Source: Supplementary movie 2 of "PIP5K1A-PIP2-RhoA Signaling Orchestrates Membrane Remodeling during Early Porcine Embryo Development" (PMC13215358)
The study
The authors lower, raise or mutate PIP5K1A, an enzyme that makes the membrane lipid PIP2, in pig oocytes and parthenogenetically activated embryos, and film the plasma membrane, vesicles and actin.

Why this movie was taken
To compare control (CTR, upper two rows) with PIP5K1A knockdown by dsRNA (PIP5K1A KD, lower two rows). Green is PHPLCD1-eGFP, a PIP2 probe; red/orange is UtrCH-mCherry, an F-actin probe; the third column of each panel is the merge. The zona pellucida was removed and the cells flattened. Each condition has two optical slices; from the paper's imaging scheme, slice 1 is probably the center and slice 2 the top layer. Panel A: imaging started 3 h after microinjection; panel B: 12 h after. Clocks are minutes:seconds and differ: A runs 00:00 to 07:10, B 00:00 to 13:00. Scale bar 25 µm.

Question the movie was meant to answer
Does PIP5K1A knockdown change the distribution and movement of the PIP2 and F-actin signals at the membrane and inside the cell, at either time?

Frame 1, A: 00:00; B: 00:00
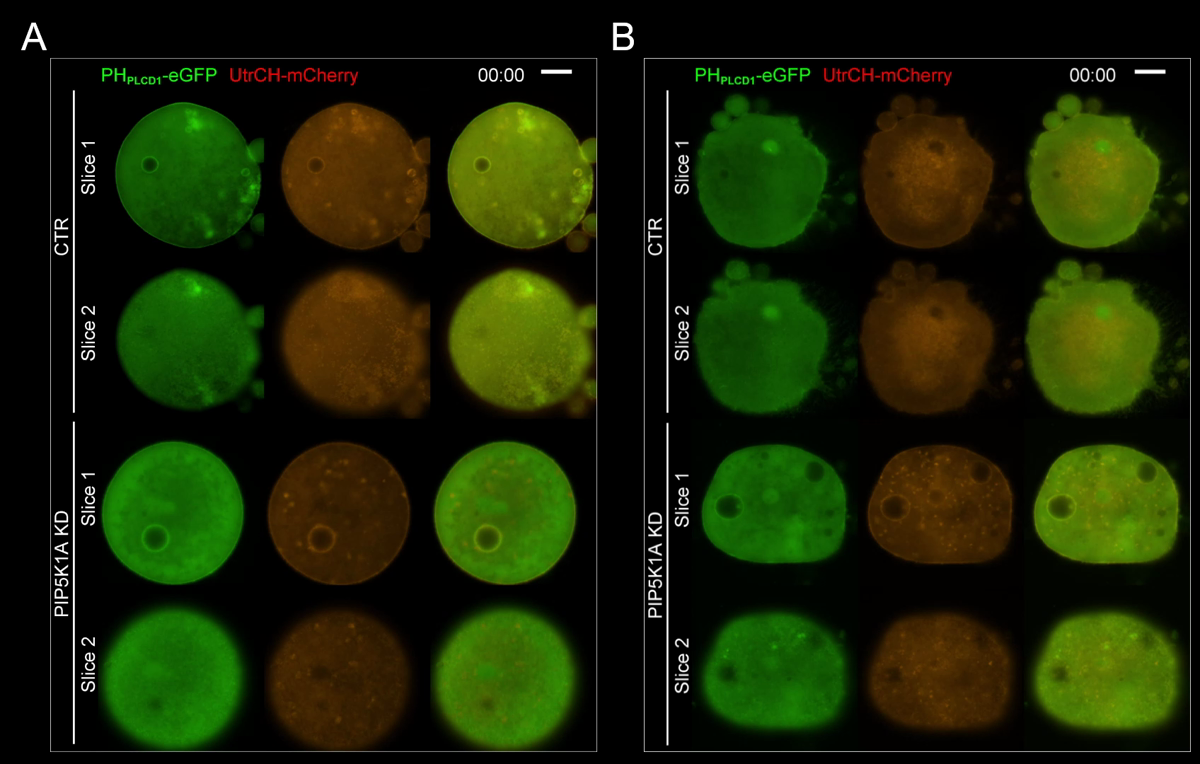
These are single pig oocytes or one-cell parthenotes, each bounded by a plasma membrane over an actin cortex. PIP5K1A phosphorylates PI4P to make PIP2, which in other cells anchors membrane to cortex and recruits proteins that promote actin assembly. PHPLCD1-eGFP sits on PIP2-rich membrane and otherwise stays in the cytosol; UtrCH-mCherry marks F-actin. The experiment asks whether less enzyme changes where both sit and move.

At 3 h, the control carries both probes along its edge and in clusters near the cortex, with spherical blebs or fragments attached to one side, where the upper slice shows fine actin-rich texture. The knockdown cell is smoother, with largely diffuse PIP2 probe and scattered actin foci. Its large vacuole is nonetheless ringed by both probes, so PIP2 is not gone; protein made before the dsRNA, or another PIP5K, could supply it.

At 12 h, the control bears fine protrusions and blebs, and F-actin fills the cytoplasm around a body that contains PIP2 probe but little UtrCH, probably a pronucleus holding unbound probe. The knockdown cell has a smooth edge, several vacuoles, one clearly double-ringed, and many actin puncta. With one cell per condition, these differences are only suggestive, and movement is still unknown.

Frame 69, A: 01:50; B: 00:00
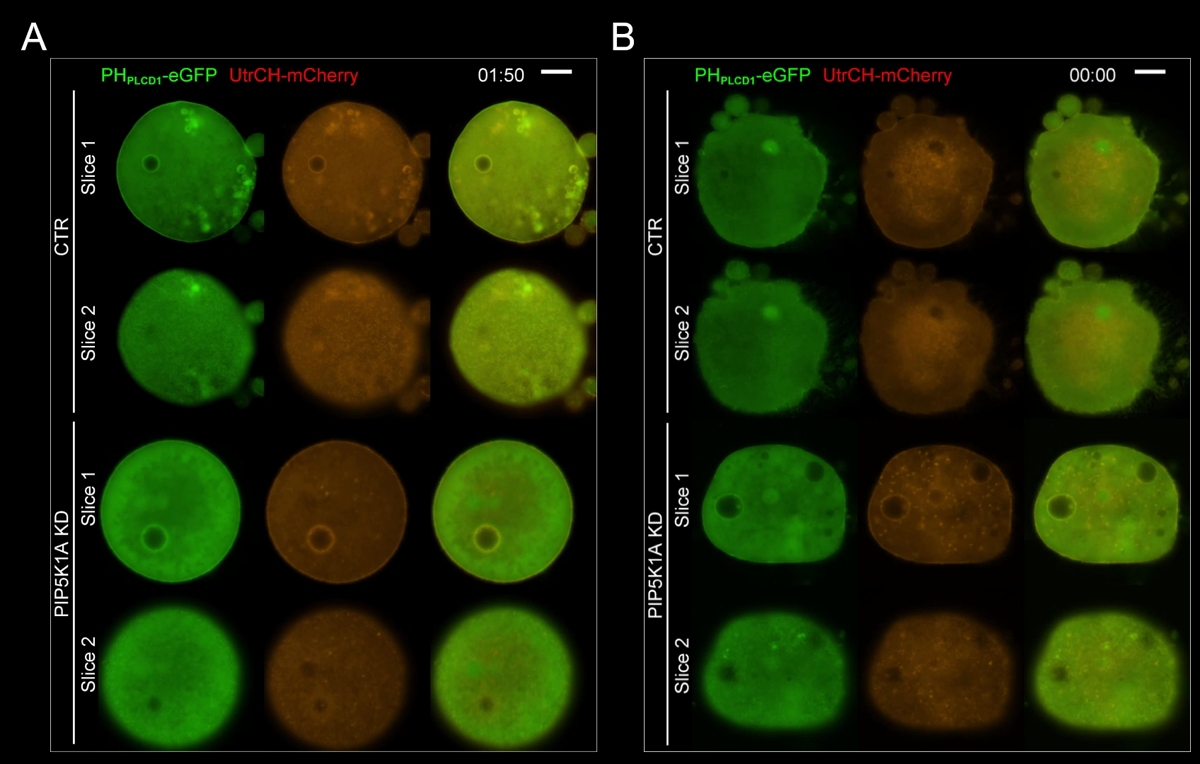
At 3 h, the knockdown cell loses most of its visible actin foci within the first minute, while its cortex and vacuole coat persist. UtrCH puncta thin out by 00:30 and few remain by 01:00 in either slice, yet the vacuole keeps its radius of about 8 µm and both probe rims. A plane that still cuts the vacuole the same way makes a focus shift an unlikely reason for the loss. The foci are probably short-lived actin patches that disassemble, while the coat is a more stable or continually renewed pool.

The control does not share this loss. Its fine surface actin, seen in the upper slice, becomes denser until about 01:20 and has only begun to thin by 01:50, and its vacuole keeps its UtrCH rim. It also keeps its PIP2-probe clusters beneath the cortex, and more of them come into view beside the attached blebs. Some are small rings carrying both probes, which suggests membrane vesicles with associated actin rather than solid aggregates. They shift only slightly and show no clear inward traffic.

The 12 h clock still reads 00:00, so those unchanged cells say nothing yet about stability.

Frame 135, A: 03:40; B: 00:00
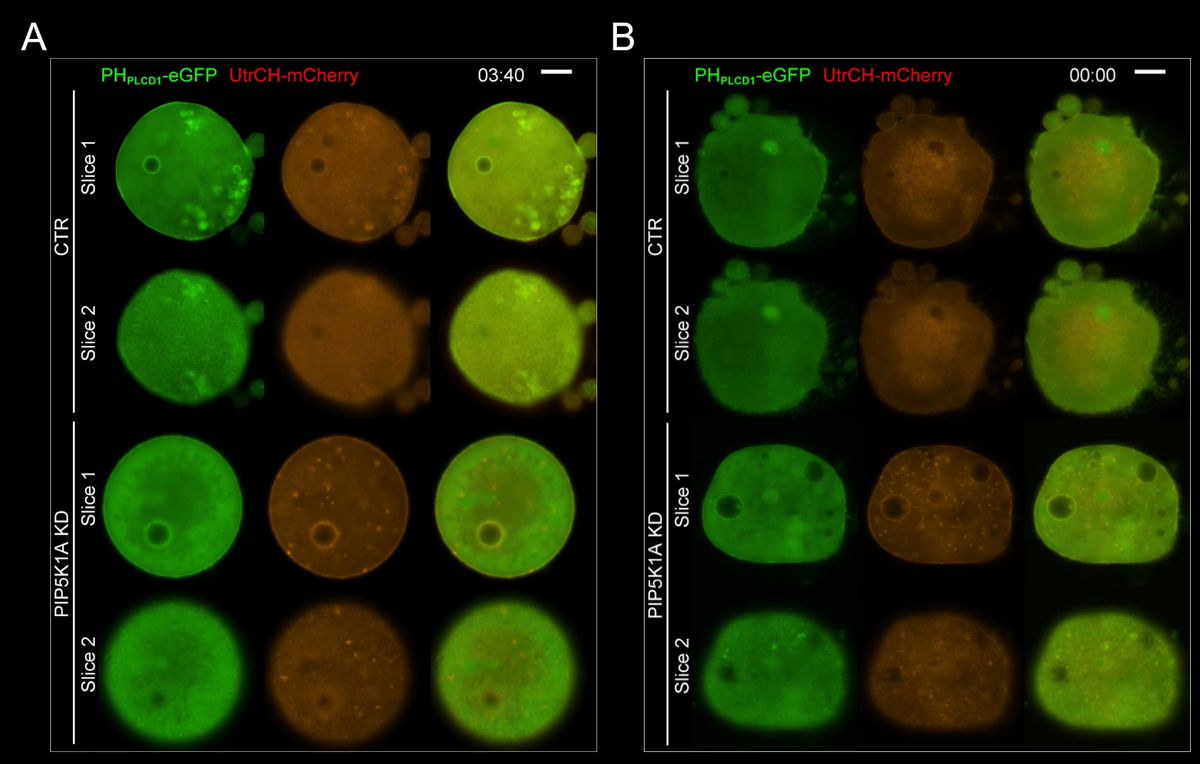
At 3 h, the two cells now move in opposite directions: the knockdown cell regains its actin foci while the control clears much of its F-actin. In the knockdown cell, UtrCH puncta reappear from about 02:00 in both slices, are most numerous near 03:00, and are fewer but brighter by 03:40. The vacuole keeps its size and both rims, so the plane has probably not moved, and this fits foci that disassemble and reassemble over minutes from a shared actin pool. In the central slice few foci have a matching PIP2-probe spot, so their actin probably does not depend on local PIP2-rich membrane.

The control loses the fine surface actin in its upper slice between about 01:50 and 02:50. UtrCH fades from its vacuole rim and weakens on the subcortical vesicles over the same minute. The total UtrCH signal still rises, so bleaching does not explain this. The PIP2 probe stays on the vesicles and strengthens around the vacuole. PIP2-rich membrane can therefore outlast its actin coat, probably as the actin turns over. A UtrCH-poor body, probably a pronucleus, comes into view near the vacuole from about 02:40.

The 12 h clock still reads 00:00, so those cells add nothing yet.

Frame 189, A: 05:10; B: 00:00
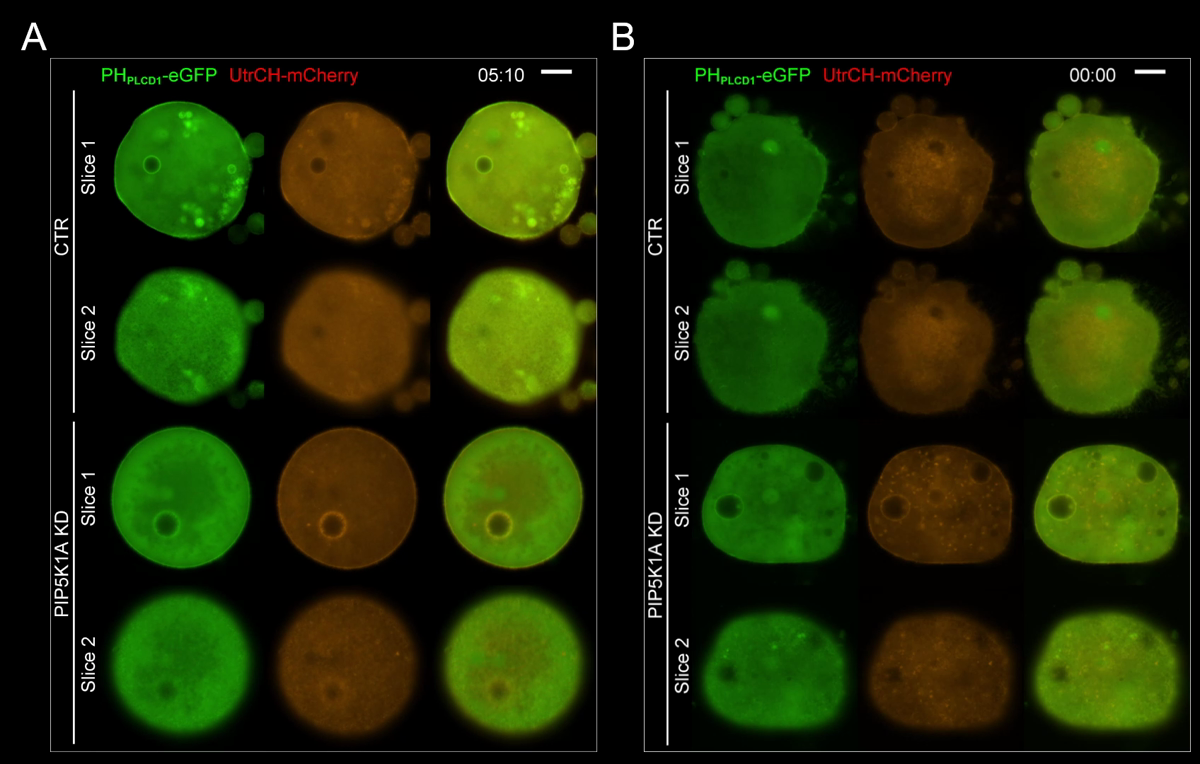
At 3 h, the knockdown cell loses its actin foci a second time. UtrCH puncta are still numerous at 03:50, sparse by 04:20 and nearly absent by 05:10 in both slices, while the cortex and vacuole coat keep their F-actin and the overall UtrCH signal does not fall. Bleaching is therefore a poor explanation. The cell shifts sideways, but the central slice still cuts the vacuole at the same size with the same rims, so a repeated focus shift is also unlikely. Loss, return and loss again within about five minutes fits foci that assemble and disassemble in near synchrony across the cell. In HeLa cells, by contrast, actin stays 3 to 5 min on one group of mitochondria and then moves to a neighbouring group (PMC5056443); no such sweep is evident here.

The control does not rebuild the surface actin it lost, yet PIP2-probe texture at its surface becomes stronger. Its PIP2-probe clusters stay beneath the cortex and resolve into discrete round vesicles, some ring-like, with little directed movement. Its vacuole keeps a clear PIP2-probe rim with little UtrCH, so the two signals remain uncoupled there, whereas they overlap on the knockdown vacuole.

The 12 h clock still reads 00:00.

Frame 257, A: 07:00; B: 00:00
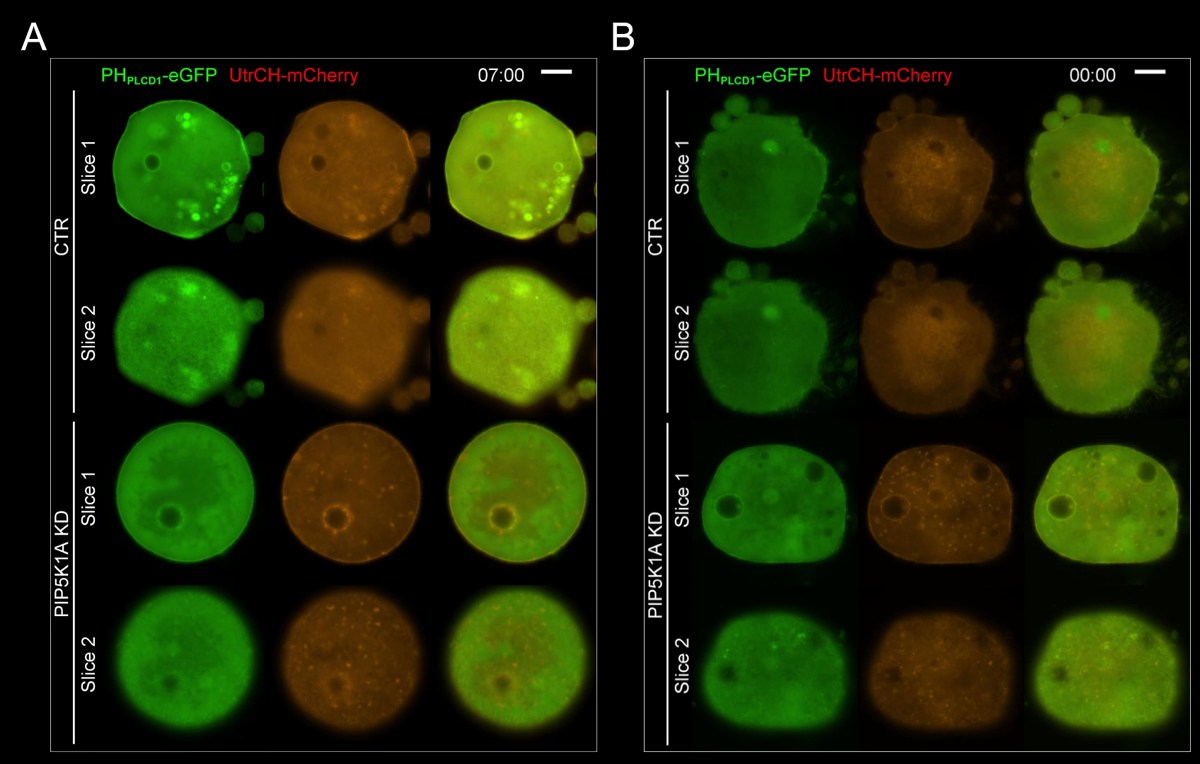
At 3 h, the knockdown cell assembles its actin foci for a third time, which strengthens the case for a recurring actin cycle. Small UtrCH projections appear on the vacuole around 05:40; foci then multiply through the cytoplasm and beneath the cortex from about 06:00, becoming numerous in both slices by 06:40 to 07:00. High-foci states near 00:00, 03:00 to 03:40, and 06:40 to 07:00 suggest recurrence roughly every 3.5 min. The vacuole keeps its size while its smooth actin coat becomes beaded, so focus drift is a weak explanation. Its PIP2-probe rim shows much weaker beading, so actin probably reorganizes without a comparable change in PIP2.

The control becomes more angular, and both probes build up at the corner facing the attached blebs, where the cortex now stands out from the cytoplasm behind it. Local cortical actin assembly or membrane folding under uneven tension, or tethering to the blebs, could produce this. UtrCH on its PIP2-probe vesicles recovers only slightly, and its vacuole's PIP2-probe rim dims toward the cytoplasmic level although the vacuole stays the same size. PIP2 on that membrane may therefore be falling as the cortical signal rises.

The 12 h clock still reads 00:00.

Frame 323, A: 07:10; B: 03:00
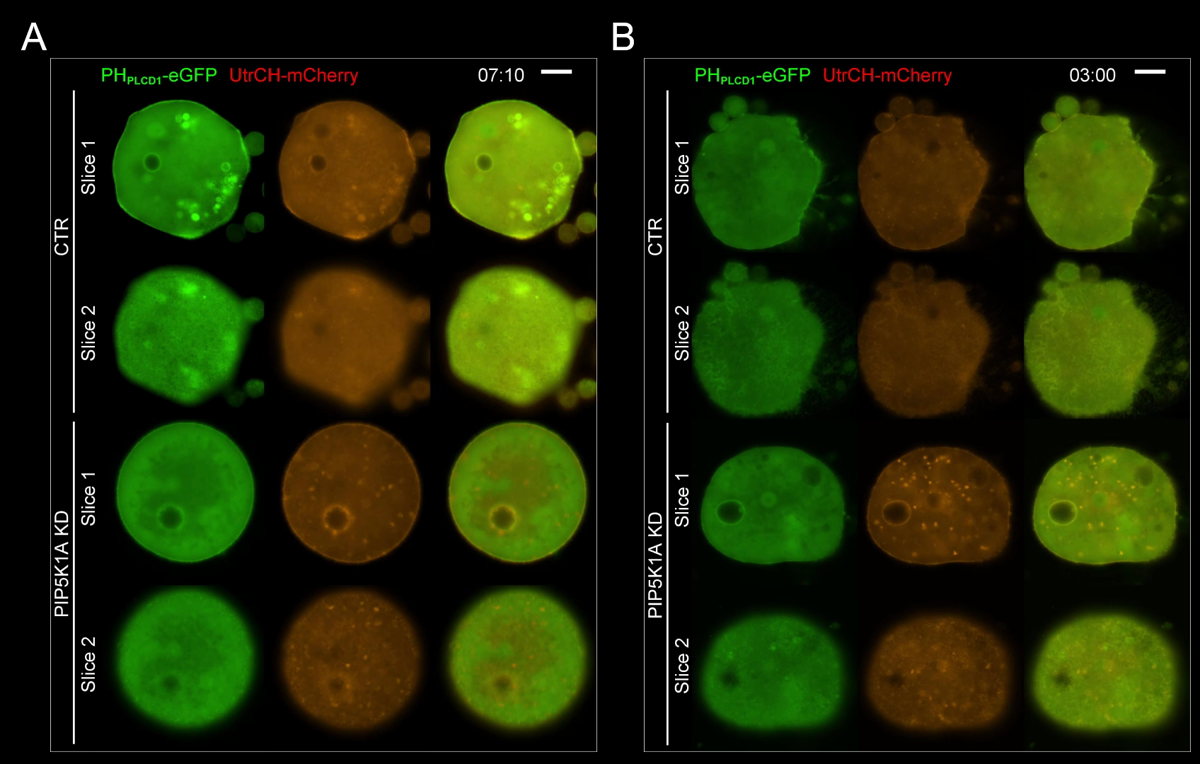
At 12 h the two cells now diverge. The control loses its haze of cytoplasmic F-actin, while the knockdown cell gains brighter, coarser actin foci. In the control, the UtrCH around the probable pronucleus, about 1.5 times the level nearer the edge at the start, falls most steeply between 00:20 and 01:40 and is almost even with it by 03:00. Both slices lose it together, and the UtrCH-poor pronuclear body keeps its size of about 11 µm and its contrast, so actin disassembly or dispersal is a better explanation than a shift in focus. The PIP2 probe inside that body fades over the same minutes. Fine PIP2-probe ridges, probably microvilli or membrane folds, emerge in the upper slice. The side facing the loose fragments straightens into an angular edge with both probes along it, which suggests local cortical tension or tethering.

In the knockdown cell, UtrCH foci brighten from about 00:40 without first disappearing, while their number falls slightly. Actin may be assembling or coalescing there, mostly without matching PIP2-probe spots in the central slice. The large vacuole keeps its PIP2-probe rim, and a central body with PIP2 probe inside is probably a pronucleus.

The 3 h series ends at 07:10 with the knockdown foci still present, so the third cycle's outcome is unseen.

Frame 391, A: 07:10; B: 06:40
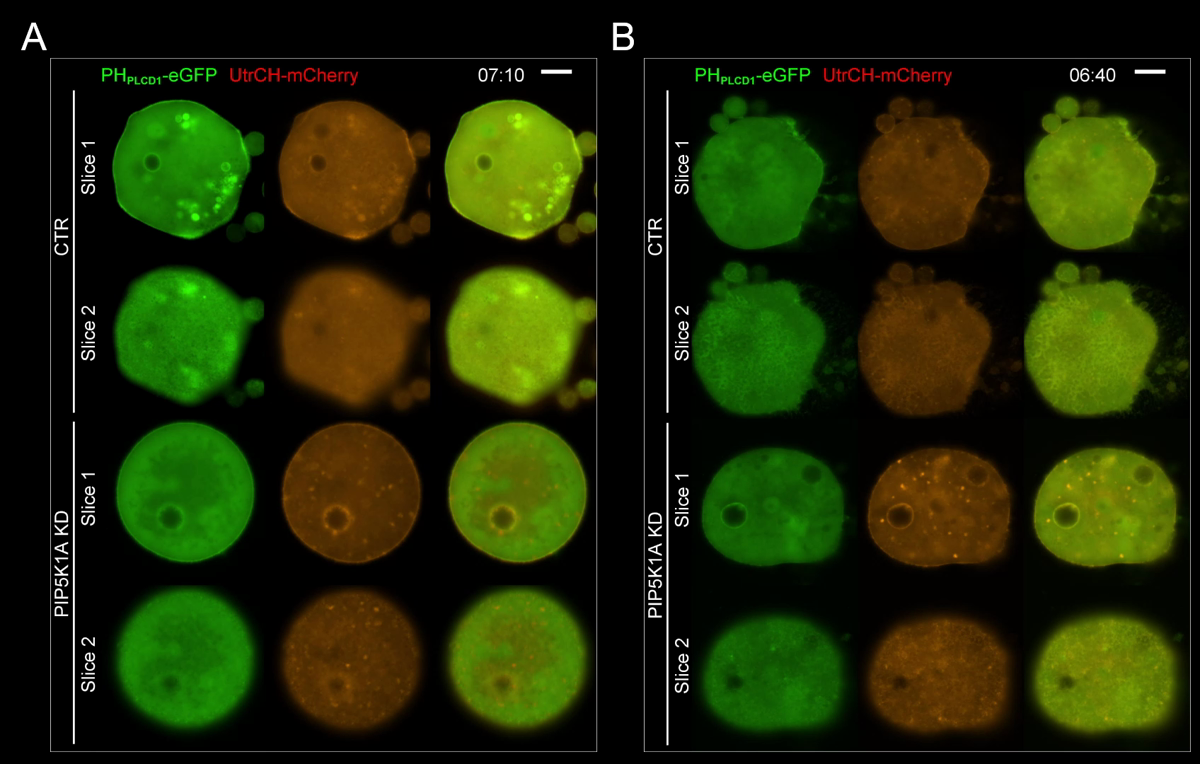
At 12 h, the knockdown cell keeps its actin foci throughout these 3 min 40 s, so it does not repeat the near-complete losses seen at 3 h. Its UtrCH puncta stay bright and become fewer in the central slice by 06:40, with only modest shifts in position. This fits slow turnover or gradual merging of long-lived actin patches, though some may simply leave the focal plane. Meanwhile the large vacuole rounds up from about 04:40 and its outline shrinks slightly, from roughly 16.5 to 15 µm across. It keeps both probes around it without a clear gain in either, so its membrane probably relaxes without a new actin coat forming. Most foci in the central slice still lack matching PIP2-probe spots.

The control does not recover its earlier actin haze, but it now gains discrete actin foci of its own: small UtrCH puncta appear through the central slice and become plain from about 04:40, still fewer and dimmer than in the knockdown cell. F-actin also strengthens along its angular edge, with PIP2 probe building up at the corner near the attached blebs. PIP2-probe ridges become denser in its upper slice and UtrCH texture increasingly follows them, consistent with actin-supported microvilli or folds.

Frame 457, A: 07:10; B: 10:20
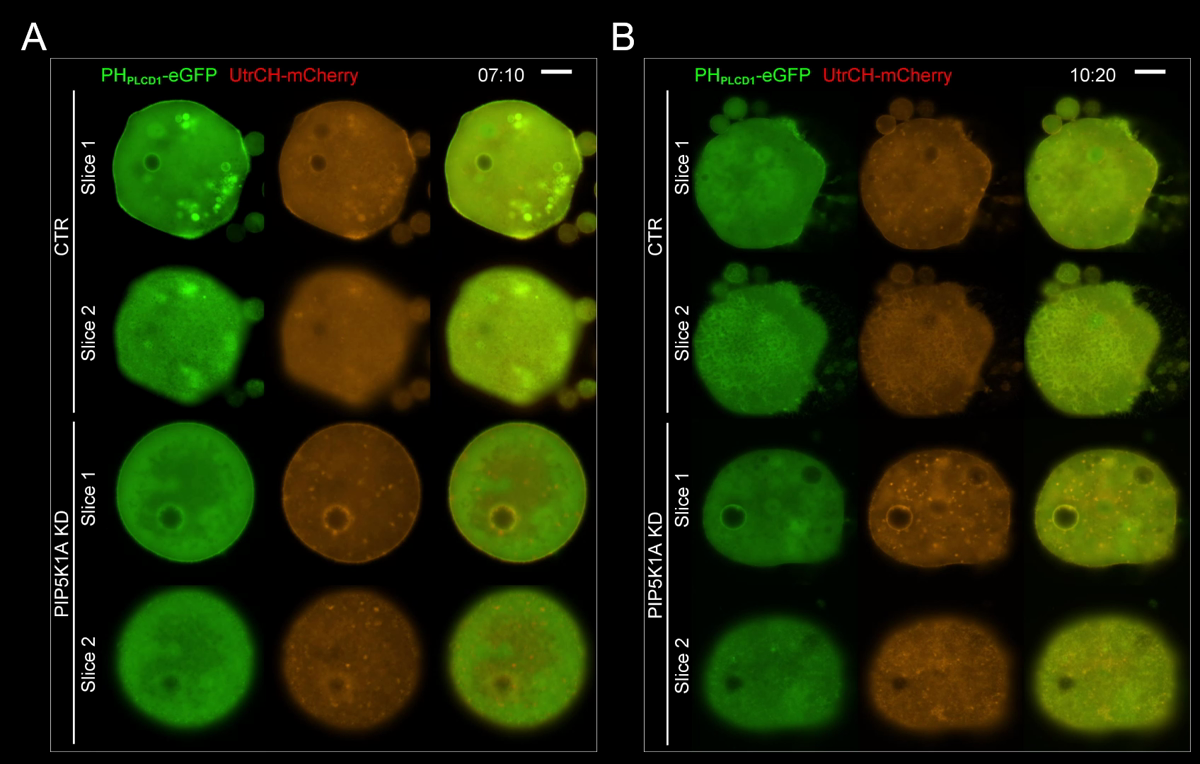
At 12 h, the knockdown cell shifts from a few coarse actin foci to many finer ones, again without an intervening clearance. Its brightest UtrCH puncta dim or drop out from about 08:20, while smaller ones multiply through the central slice by 10:20. Gradual merging therefore does not describe this interval. Actin is more likely redistributing by patch disassembly and new assembly, although a small focus change could swap one set of foci for another. The large vacuole keeps its size, and its rim of both probes now stands out slightly more from the cytoplasm, so this membrane-associated pool again looks steadier than the foci, most of which still lack matching PIP2-probe spots in the central slice.

The control changes less. Its upper-slice PIP2-probe ridges form a coarse mesh, probably microvilli or surface folds, with weaker UtrCH texture along them. The UtrCH puncta in its central slice persist and some brighten, so actin foci are not unique to knockdown, only sparser and dimmer here. Both probes are brightest on the edge at the corner near the attached blebs, and there is no clear inward vesicle traffic.

